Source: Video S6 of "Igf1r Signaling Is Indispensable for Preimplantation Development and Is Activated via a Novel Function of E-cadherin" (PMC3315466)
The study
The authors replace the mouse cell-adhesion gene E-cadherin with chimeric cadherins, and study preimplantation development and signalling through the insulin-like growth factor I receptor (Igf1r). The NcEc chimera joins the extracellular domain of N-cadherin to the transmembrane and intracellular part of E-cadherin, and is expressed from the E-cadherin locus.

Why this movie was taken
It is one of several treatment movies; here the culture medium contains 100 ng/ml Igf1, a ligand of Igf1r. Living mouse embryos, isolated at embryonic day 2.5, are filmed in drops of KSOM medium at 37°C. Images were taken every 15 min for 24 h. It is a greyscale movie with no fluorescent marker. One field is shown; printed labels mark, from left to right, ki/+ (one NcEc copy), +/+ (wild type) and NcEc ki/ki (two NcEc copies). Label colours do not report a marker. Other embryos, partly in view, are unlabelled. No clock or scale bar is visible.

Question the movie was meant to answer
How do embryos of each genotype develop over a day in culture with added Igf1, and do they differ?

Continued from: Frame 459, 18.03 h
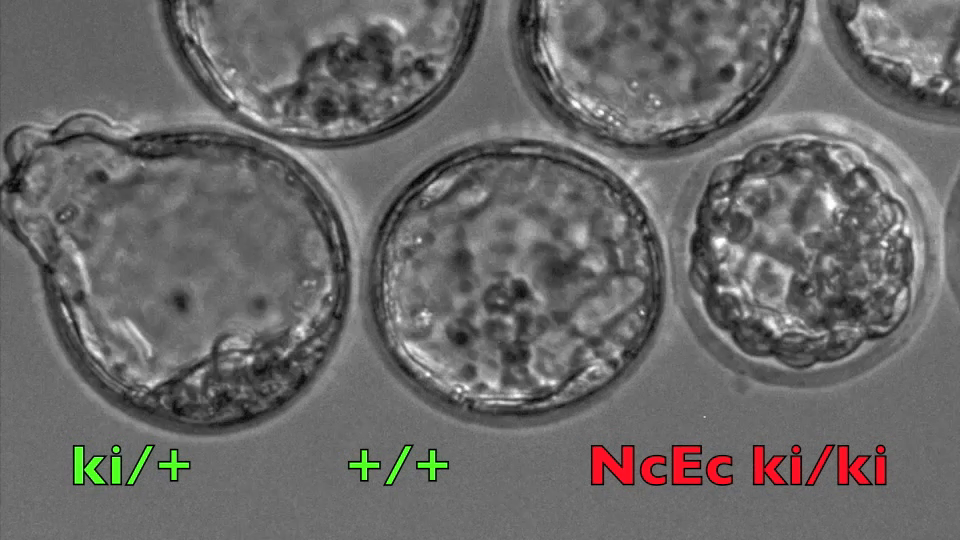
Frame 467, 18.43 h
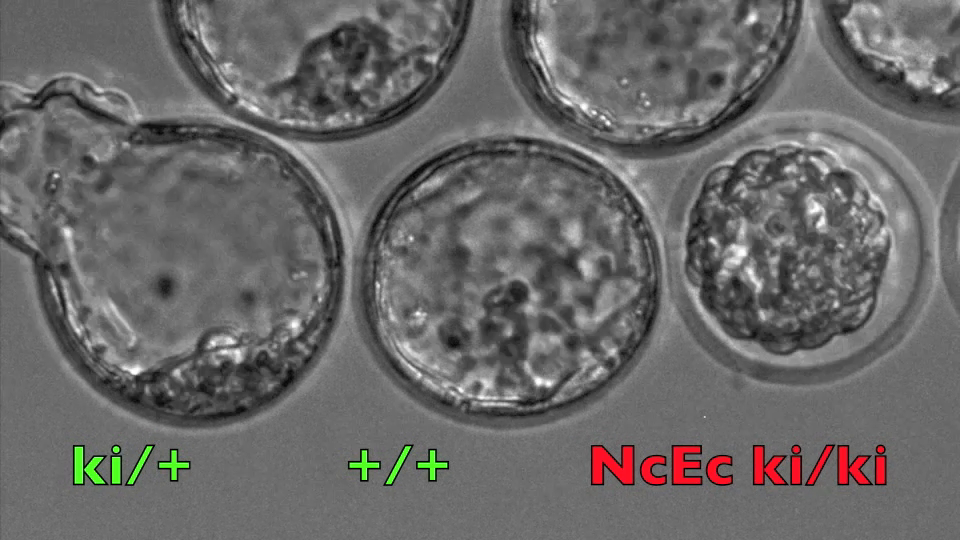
The ki/ki embryo keeps deflating instead of resealing, and its blastocoel almost disappears. At about 18.25 h, within one imaging interval, it loses another 8-9% of its diameter, again roughly a quarter of its volume, and then holds steady. The clear cavity shrinks to a few bright clefts between crowded, rounded cells, and the zona keeps its size, leaving a wide space on one side. The leak of the third collapse has therefore probably stayed open or reopened, and recoil or contraction of the trophectoderm may be squeezing out remaining fluid. The cells still form one cohesive, mulberry-like ball with no obvious shedding, so NcEc adhesion outlasts the barrier. Viability cannot be judged from this view.

The ki/+ blastocyst pushes its cell-lined shoulder further out through the zona, in the same step, while its main cavity stays inflated, so hatching is advancing with little fluid loss. The wild type shows no collapse or hatching.

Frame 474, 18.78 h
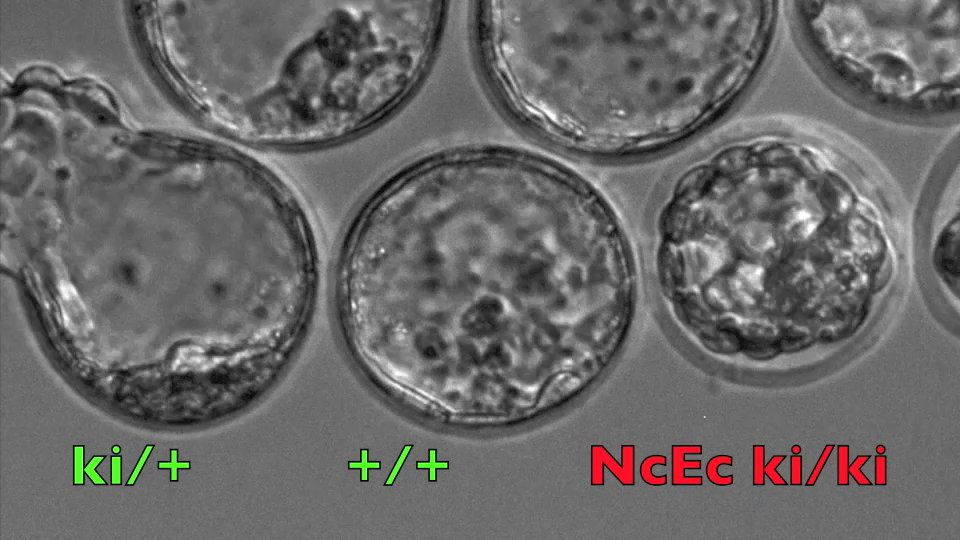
The ki/ki embryo is regaining fluid, so its trophectoderm can still pump and has closed the leak at least partly. It recovers in two steps, by about 18.53 h and again at 18.78 h, adding roughly 8% to its mean diameter, or about a quarter of its volume. The clefts widen into several clear pockets divided by cell strands. A ring of rounded wall cells is distinct again, and a dense group at one side is probably the inner cell mass. The leak I suspected at 18.43 h of staying open therefore closed, or narrowed enough for pumping to outpace it. Relaxation of a contracted wall may help, and the seal may fail again as pressure rises.

The ki/+ blastocyst keeps hatching: its neck through the zona stays wide and rounded trophectoderm cells crowd the part outside, while the cavity stays inflated. The emerged part reaches the edge of the field, so its growth cannot be measured.

The wild type stays expanded. A rounded wall cell bulging inward is clearer, perhaps dividing, though focus could reveal it.

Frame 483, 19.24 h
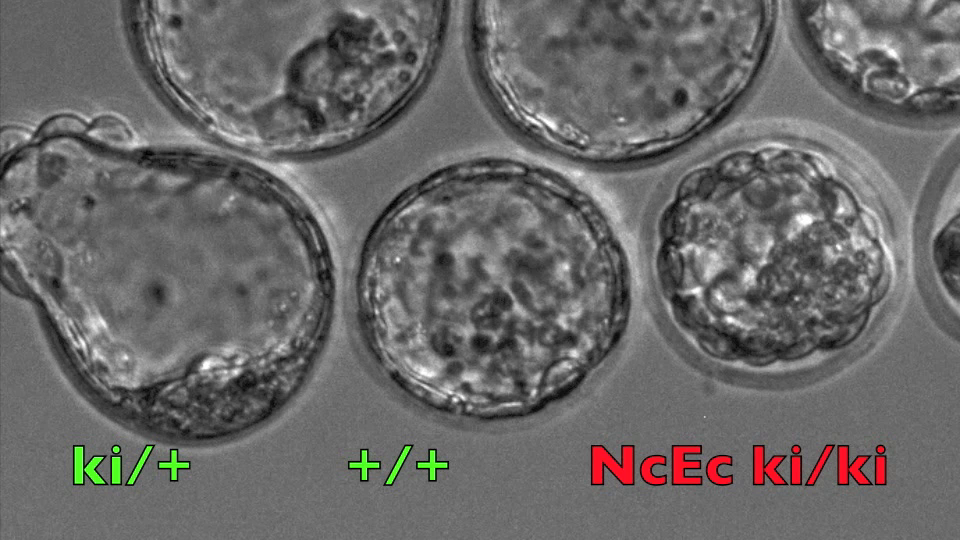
The wild-type blastocyst suddenly loses fluid, its largest step loss since about 4 h after smaller dips near 10.8 and 16.0 h. In one imaging interval, at about 19.0 h, its diameter falls by roughly 8%, or about a fifth to a quarter of its volume, and the taut wall recoils into thicker, scalloped cells. Little space opens beneath the zona, which has probably shrunk back elastically with the embryo. A brief junctional leak, perhaps with wall contraction, fits this speed. The rounded wall cell remains, but nothing shows that the leak began there. Repeated collapse therefore also occurs with normal E-cadherin, although the ki/ki embryo's recent one went deeper.

The ki/ki embryo stops enlarging but reorganises: strands across its pockets become less distinct and the presumed inner cell mass rounds into a clearer cluster.

The ki/+ blastocyst continues hatching. Its blastocoel reaches further into the emerging part, where crowded cells give way to a smoother wall, so pressure is probably stretching the exiting trophectoderm.

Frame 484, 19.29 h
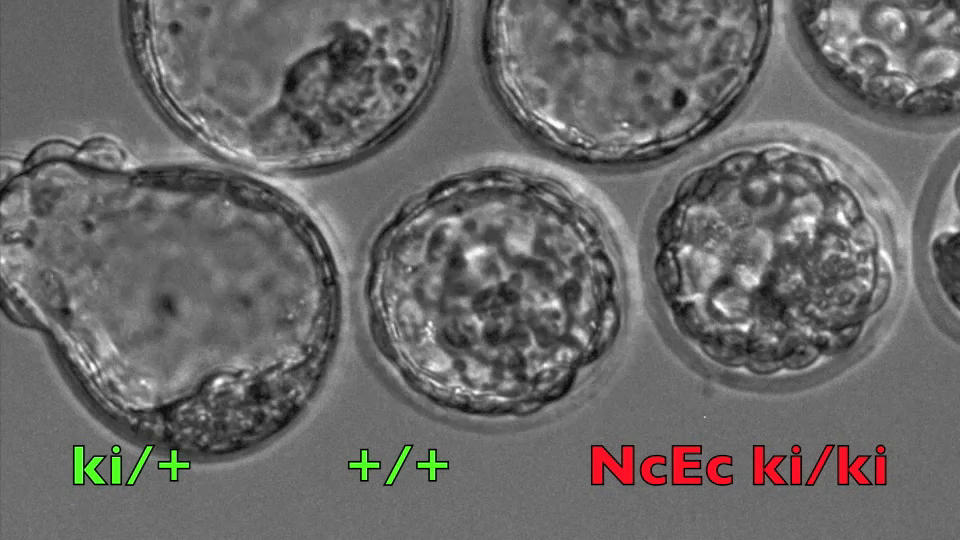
The wild-type blastocyst is still losing fluid, so its leak did not close after the first step. Within one imaging interval its diameter falls by another 6-7%, or nearly a fifth of its remaining volume, and its outer cells recoil into a more deeply scalloped ring. A clear gap now opens beneath the zona. This suggests that the zona recoiled with the embryo at first but has now stopped following it, and that the "brief" leak I proposed at 19.24 h was longer or happened twice. Wall contraction may add to it. The rounded wall cell no longer stands out, perhaps lost among its thickened neighbours.

The ki/ki embryo barely changes size: its wall cells stay beaded and joined around fluid pockets, so it is holding fluid without clearly re-expanding. Its presumed inner cell mass looks more lobed, though focus could explain that.

The ki/+ blastocyst shifts as a whole but keeps its wide neck and open cavity, with no clear hatching advance.

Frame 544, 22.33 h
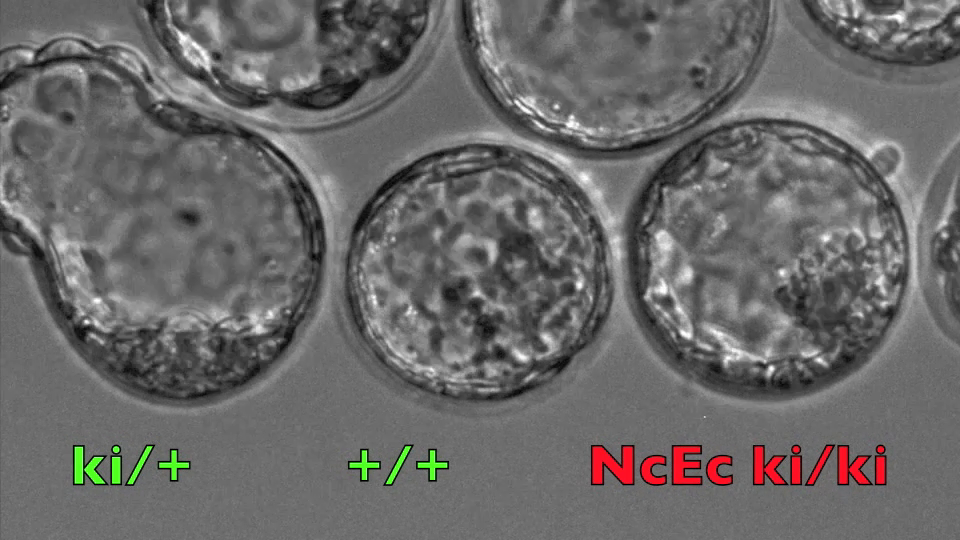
The ki/ki embryo has resealed and pumped itself back to a full blastocyst. It gains roughly a quarter in diameter, which nearly doubles its volume, and most of this comes in the first hour, by about 20.3 h; growth then slows as its wall meets the zona. Its fluid pockets give way to one blastocoel, its beaded wall flattens against the zona, and the inner cell mass gathers at one side. The NcEc junctions now hold through this pressure rise, so the renewed failure I warned of at 18.78 h did not happen. From 22.1 h a small vesicle sits outside the zona near the inner cell mass, possibly a first herniation like that of the ki/+ embryo, though it could be a fragment.

The wild type refills until about 21.0 h, then loses roughly 7% of its diameter in one imaging interval at 21.3 h and is still near that reduced size at 22.33 h; a focus shift blurs the images between, so a brief partial recovery cannot be judged.

The ki/+ blastocyst partly collapses in the same interval, at 21.3 h: its wall peels from the zona beside the inner cell mass and its cells thicken, then it refills. A second, milder thickening follows at 22.1 h, as an unlabelled neighbour collapses. Its emerged part forms a dome beyond a distinct waist and swells until about 21 h, then draws back, so hatching has not advanced steadily.

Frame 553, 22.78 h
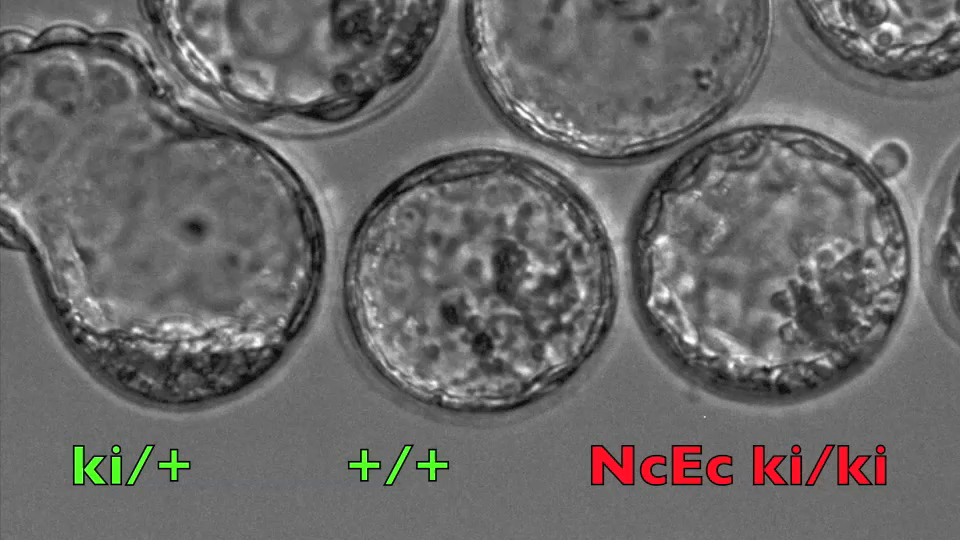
The wild type is slowly refilling, while all three embryos keep their blastocoels and none collapses. Its diameter rises by about 3% in one imaging interval, at about 22.5 h, and its wall stays thin and smooth while the cells over the cavity look less crowded. This modest regain suggests that the leak of 21.3 h has resealed, although a focus change could account for some of it.

The ki/ki embryo holds its size and its flattened wall, so its seal persists. Its presumed inner cell mass becomes more lobed, with rounded cells standing out toward the cavity; dividing, loosening or damaged cells are all possible, as is a changed focal plane. The vesicle outside its zona persists and looks slightly larger, which fits pressure-driven herniation but does not prove it.

The ki/+ blastocyst stays inflated on both sides of its waist. Rounded cells are clearer in the emerged part and a thick wall cell at the waist is no longer distinct, probably through trophectoderm rearrangement or a slight tilt, without clear further hatching.

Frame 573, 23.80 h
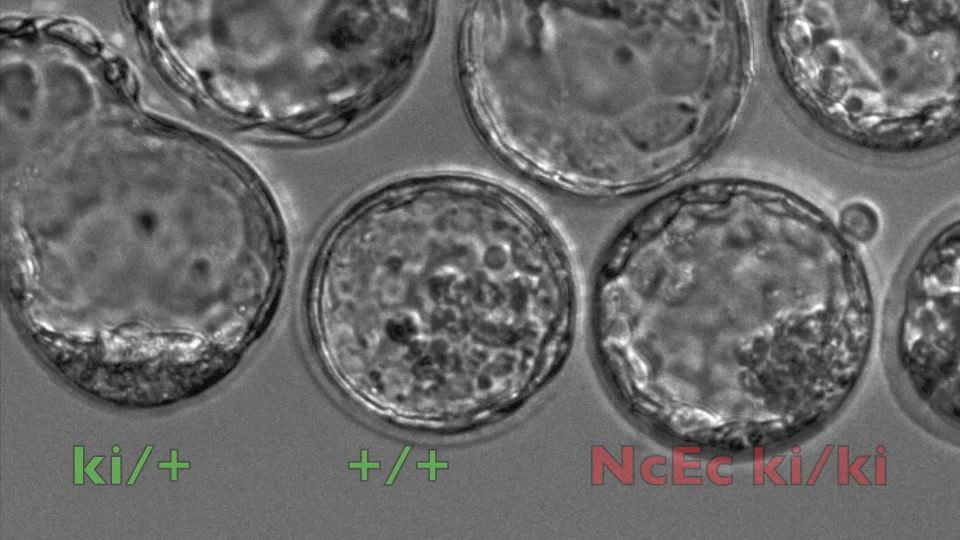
The wild type finishes refilling, then leaks again. It gains about 5% in diameter by 23.14 h and holds until 23.44 h, but loses roughly 6% by 23.65 h. Its wall draws back from the zona and the cells over the cavity look more crowded and rounded. The seal I inferred at 22.78 h was therefore short-lived, although the small loss suggests a limited leak.

The ki/ki embryo keeps its size and flattened wall, so its NcEc junctions stay tight. The separate lobes on its presumed inner cell mass become less distinct as the cluster broadens, through rearrangement or a focus change. The vesicle outside stays about the same size, which weakens my herniation reading and makes a cell fragment more plausible.

The ki/+ blastocyst stays inflated, its emerged trophectoderm still joined through the waist.

With added Igf1, this ki/ki embryo thus formed and kept a blastocyst over the day, but only untreated ki/ki embryos could show whether Igf1 was responsible.

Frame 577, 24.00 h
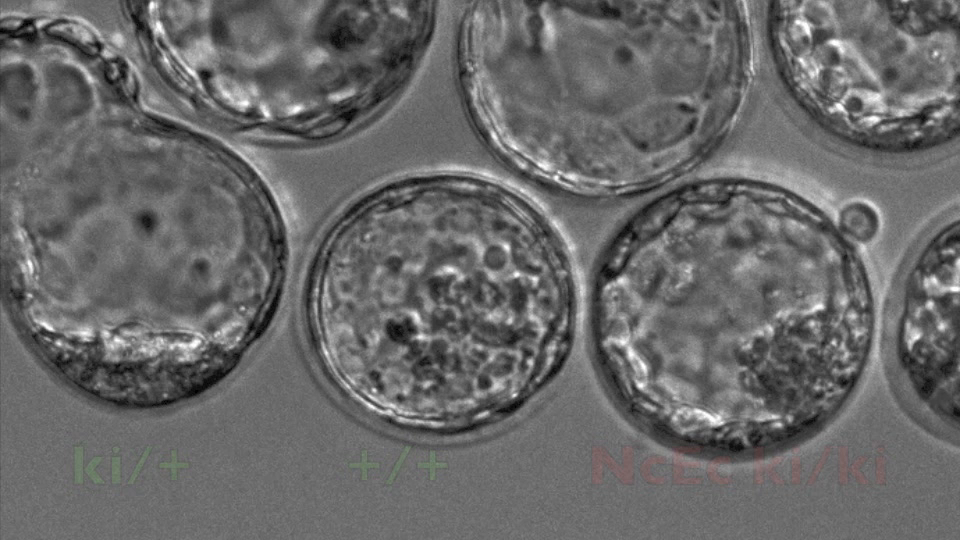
None of the three embryos visibly changes. Every cell outline is the same at 23.80 and 24.00 h while only the labels fade, so the last image is probably being held. This stillness therefore cannot show that the wild type's latest leak has stopped or that the ki/ki seal is still holding.

The day ends with all three embryos as cavitated blastocysts. The ki/+ embryo is partly hatched, its blastocoel continuing through the waist and its inner cell mass opposite the exit. The wild type is still within its zona, slightly deflated, with crowded cells over its cavity. The ki/ki embryo has stretched wall cells and a presumed inner cell mass at one side, so NcEc junctions could rebuild a fluid-holding epithelium after repeated collapse. In the study's untreated film (Video S2), a ki/ki embryo forms no blastocyst and its outer cells round up and separate while its ki/+ littermate expands. That contrast fits a rescue by Igf1, but that embryo started younger and each film labels one mutant. Whether the cells here remain healthy cannot be read from this view.

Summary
Trophectoderm inflates a blastocyst by pumping ions inward. Water follows, and cell junctions hold the fluid against rising pressure. The embryos started out of step: at 0 h the ki/+ embryo already held fluid, the wild type was compacted with at most small pale pockets, and the ki/ki embryo was lobed.

The ki/+ embryo had one large blastocoel by 3.24 h and a projection outside its zona from 7.29 h. It collapsed and refilled around 14 h, then pushed a broad shoulder through its zona from about 17.2 h, with a partial collapse and retraction at 17.52 h and another near 21.3 h. It ended partly hatched.

The wild type deflated near 4 h, showing that it already held fluid. It then grew with small step losses near 10.8 and 16.0 h, and leaked more deeply at 19.0-19.3 h and again near 21.3 and 23.6 h, without visible hatching.

The ki/ki embryo opened a cavity by about 3.5 h and was a recognisable blastocyst by 9.32 h. It collapsed near 13.0 h and stepwise between 17.0 and 18.25 h, almost losing its blastocoel, then re-expanded, mostly by 20.3 h. NcEc junctions can therefore hold fluid and recover after failure.

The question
The movie answers partly. With added Igf1, all three labelled embryos formed blastocysts and kept cavities to the last images (9.32, 12.35 and 24.00 h; the final image is held). They differed in timing and stability: only ki/+ clearly hatched (17.92-24.00 h), and ki/ki had the deepest collapse (18.43 h) yet recovered (22.33 h). These differences cannot be assigned to genotype, because there is one labelled embryo of each, their starting stages differed, and the wild type also leaked repeatedly (4.25, 19.24-19.29 h). For Igf1, the study's untreated film (Video S2) is informative: its ki/ki embryo made no blastocyst and its outer cells separated, while its ki/+ littermate expanded. The contrast supports rescue, but that embryo started younger and was filmed separately. Brightfield does not report Igf1r activity, lineage or cell survival.

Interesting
1. The ki/ki cells stayed joined while their barrier failed (17.01-18.43 h), then resealed. Adhesion may outlast tight-junction sealing, although wall contraction could drive part of the collapse. Confidence is moderate. Test: film fluorescent dextran leakage with labelled ZO-1 and myosin, with and without myosin inhibition, across many embryos.

2. The ki/+ projection vanished on collapse (14.38 h) and returned on refilling (16.91 h); the later shoulder also retracted as the embryo lost about 15% of its volume (17.52 h). Blastocoel pressure probably drives trophectoderm through a weak spot in the zona, which embryo-derived trypsin-like proteases may help open (PMC1713233). Confidence is moderate to high for pressure, low for how the spot arose. Test: deflate the cavity by micropipette or block pumping with ouabain, and separately inhibit proteases.

3. Expansion came as slow growth broken by sudden losses, in the wild type and ki/+ as well (1.97, 4.25, 10.58-10.84 and 16.0 h). Such cycles may be normal pressure release, with NcEc changing only their depth. Confidence is moderate for the pattern, low for any genotype effect. Test: measure the size and frequency of step losses in many stage-matched embryos of each genotype, with and without Igf1.

